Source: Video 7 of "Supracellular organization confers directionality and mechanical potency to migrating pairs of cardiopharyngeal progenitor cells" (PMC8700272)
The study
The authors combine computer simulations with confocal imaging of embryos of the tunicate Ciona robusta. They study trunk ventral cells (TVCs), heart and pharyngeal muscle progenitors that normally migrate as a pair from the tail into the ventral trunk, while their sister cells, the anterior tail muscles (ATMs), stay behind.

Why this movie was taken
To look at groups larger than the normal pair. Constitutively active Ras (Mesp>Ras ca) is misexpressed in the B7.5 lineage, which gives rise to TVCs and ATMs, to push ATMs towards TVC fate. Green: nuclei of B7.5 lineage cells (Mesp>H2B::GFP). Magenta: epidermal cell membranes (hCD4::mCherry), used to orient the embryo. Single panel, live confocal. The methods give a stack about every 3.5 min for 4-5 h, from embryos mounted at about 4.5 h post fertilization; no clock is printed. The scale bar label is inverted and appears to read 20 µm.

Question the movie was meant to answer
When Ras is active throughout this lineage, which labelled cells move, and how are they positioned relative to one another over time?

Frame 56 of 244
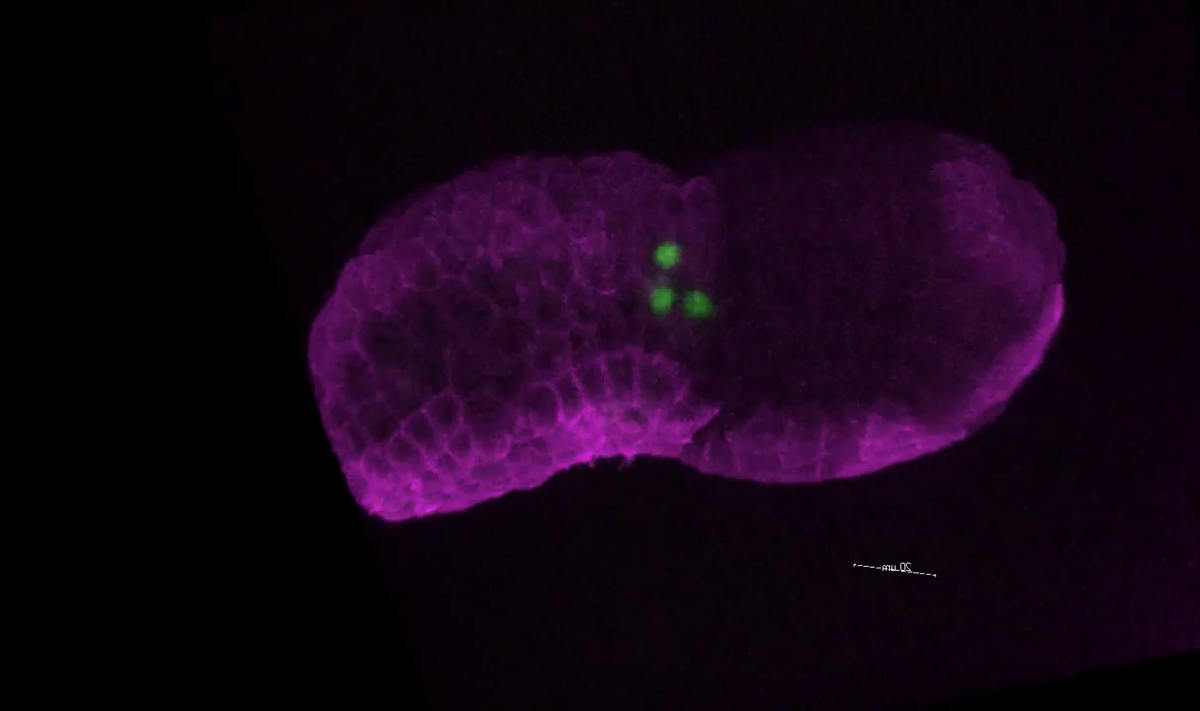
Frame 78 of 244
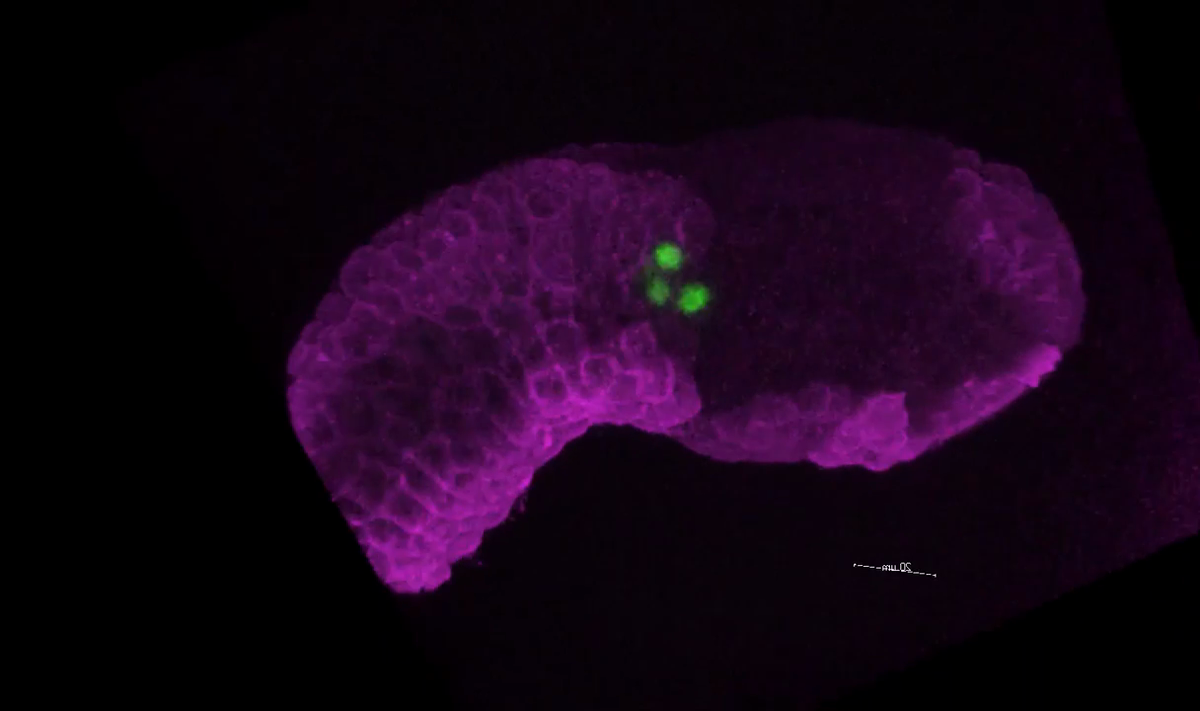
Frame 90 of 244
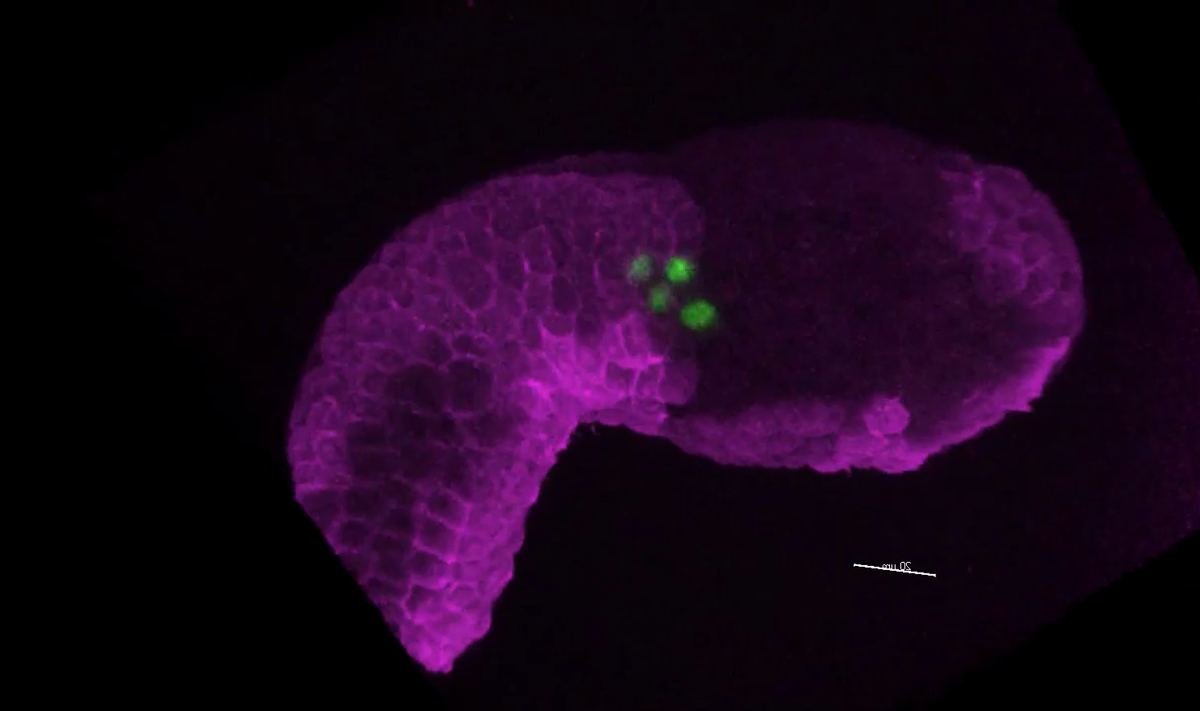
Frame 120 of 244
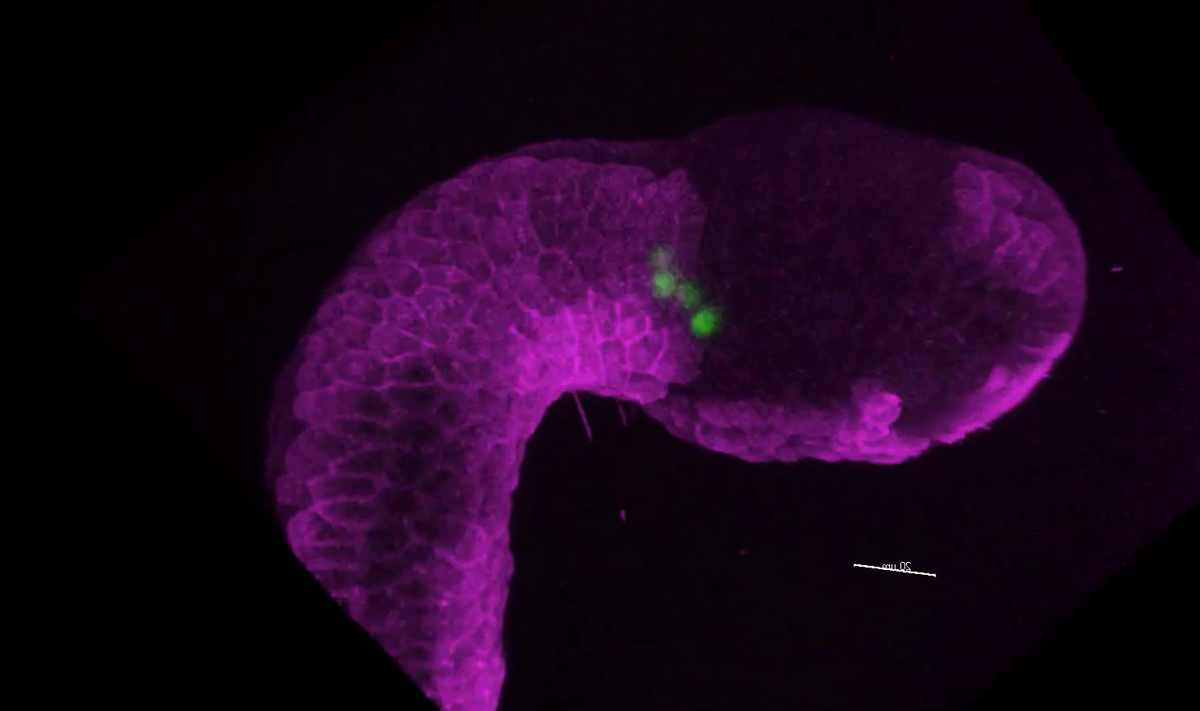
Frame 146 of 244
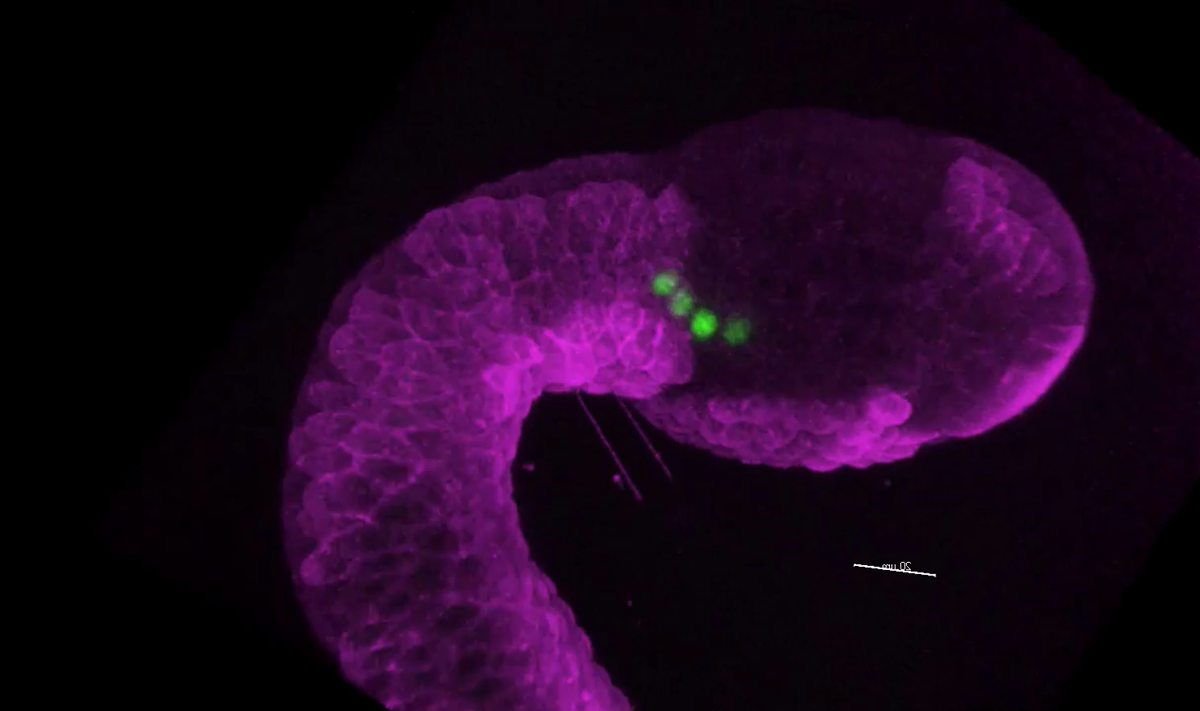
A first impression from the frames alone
Epidermis carries thin, straight hCD4::mCherry-positive filaments; one lengthens to roughly 120 µm. Seen: short bristles appear on the concave epidermal surface by about frames 56-62. By frames 117-131 two or more thin, parallel filaments project from the bend. They lengthen together through about frame 165, then only one is clear. By rough estimate with the 20 µm bar, it is about 12 µm long at frame 120, 30 µm at 146, 60 µm at 172, 100 µm at 206 and 120 µm at 232-241. It stays straight and unbranched, and elongation slows near the end. At the stated stack interval this is on the order of 1 µm/min. The notes do not mention it. Inference: the label suggests epidermal plasma membrane. It could be a membrane tether drawn out as the surface moves away from an attachment, a very long filopodium or cytoneme-like process, or an extracellular strand carrying shed membrane. The length seems large for an ordinary filopodium or cilium. A filamentous contaminant is less likely because several bristles arise at one site and lengthen together, but it is not excluded.

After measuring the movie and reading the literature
Skin threads stretch as sea-squirt embryo pulls away
As a sea-squirt embryo bends and turns in its dish, straight threads labelled with a skin-membrane marker lengthen behind its tail base, one to about 120 micrometres, with far ends that stay nearly still while the body moves away.

What attaches the threads was not seen, and no cutting, bleaching or z-stack test could be run, so the mechanism below is inferred.

As the tail of this Ciona embryo bends, thin straight threads carrying the epidermal membrane marker stand out from the concave ventral side just behind the trunk. They are real. The longest was traced at 30 of 30 time points from frame 119 to 244 and lengthens from 7 to 122 µm, about 1.1 µm/min, levelling off at the end. The first reader's lengths were about right. One correction: the small bristles at frames 55-64 largely disappear by frames 68-72, and the long threads begin as new spikes near frames 100-110.

Does the tip grow out, or does the body move away? The movie is registered to the embryo, which hides this, but the edge of the raw camera field is visible and rotates. I fitted it and moved coordinates back into the dish frame. In 2 of 2 testable threads the tip hardly moved while the base receded: 2.9 against 35.5 µm for the main thread (frames 119-162), and about 2 against 22 µm for the second (frames 132-162). Against this, the main tip drifts 25 µm by frame 244, where few borders are visible and two fits fail. The spacing of the two tips is no more constant than that of their bases, so it adds nothing. A faint spot beyond the tip keeps roughly its offset in 13 of 18 late time points and shares the drift. Brightness per length dips and then rises; this cannot be read as membrane supply without raw data.

Threads occur in 2 of 3 other movies. Video 8, also active Ras, has several; two tips shift 34-45 px while nearby epidermis recedes 134-203 px. The Video 10 file, without Ras in either possible caption, gains them late. The Video 9 file has none. The dish-frame test itself was possible only in the main movie.

The best explanation is retraction fibres: membrane stuck to the dish or to debris and drawn out as the embryo moves. Embryos sat in glass-bottom dishes. A membrane-bearing extracellular strand would behave the same way. Active tip growth fits poorly.

The paper passages searched, Figures 3-5 and the reporting form do not mention or show the threads. Retraction fibres are well known in migrating cells. What is left as new is only the setting and length. The practical value is a caution that embryos in such recordings may be locally anchored.

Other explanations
1) Extracellular strand (tunic, mucus or cellulose) carrying shed membrane and anchored the same way (about 10%). For: identical kinematics. Against: strong epidermal-marker signal along the whole length that does not dilute overall, but this is display data. Not excluded.
2) Actively growing filopodium or cytoneme (about 6%). For: membrane label, attached base. Against: in 2 of 2 testable filaments the tip does not advance in the dish frame while the length grows. Base-driven extension cannot be separated from pulling; actin was not labelled.
3) Debris fibre, or projection or registration artefact (about 2%). Against: several arise and lengthen from one surface, in 3 of 4 embryos. Registration adds apparent swing, not length.
4) Cilium or sensory process (about 1%). Against: length of 120 µm, near-stationary tip.
5) Active Ras as the cause (about 1%). Against: the driver is for the B7.5 lineage, and the Video 10 file, whose possible captions do not include Ras ca, also has filaments (1 of 2 non-Ras movies). Two Ras movies of two do show them, so an effect on frequency is not tested.

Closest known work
Nearest opened: PMC11473597 (passages), a review of migrasomes. Same: retraction fibres are elongated membrane tethers extending from the rear of migrating cells; related vesicles are reported in zebrafish gastrulation. Differs: migrating cells, not an embryonic epithelium receding from an outside anchor. Abstracts only: PMC9786993 and PMC7617726, retraction fibres left by migrating cells; PMC8230032, neutrophil tethers about 20 µm long under flow; PMC5612238 and PMC10986139, ascidian outer matrix and tunic, relevant to the strand rival. What is left as new: the setting only, ascidian tail epidermis, and the ~120 µm length. No returned opening described it, but only titles and abstracts were searched.

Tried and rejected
Treating the bristles at f55-64 as the start of the same filaments: they mostly vanish by f68-72. Relying on the fitted border throughout: late frames show too few edges, with misfits at f197 and f218. Constant tip spacing as evidence: base spacing is about as constant, so it was dropped as a discriminator. Blob detections before f171, and 5 of 18 after it (f197, 201, 214, 218, 222), were misdetections. Constant brightness as proof of membrane supply: weakened, since the reporter is not normalised. Ras as a requirement: not supported by the Video 10 file. A bar estimate of about 91 px was replaced by the measured 83.6 px. The earlier statement of 26 traced time points was wrong; it is 30 of 30.

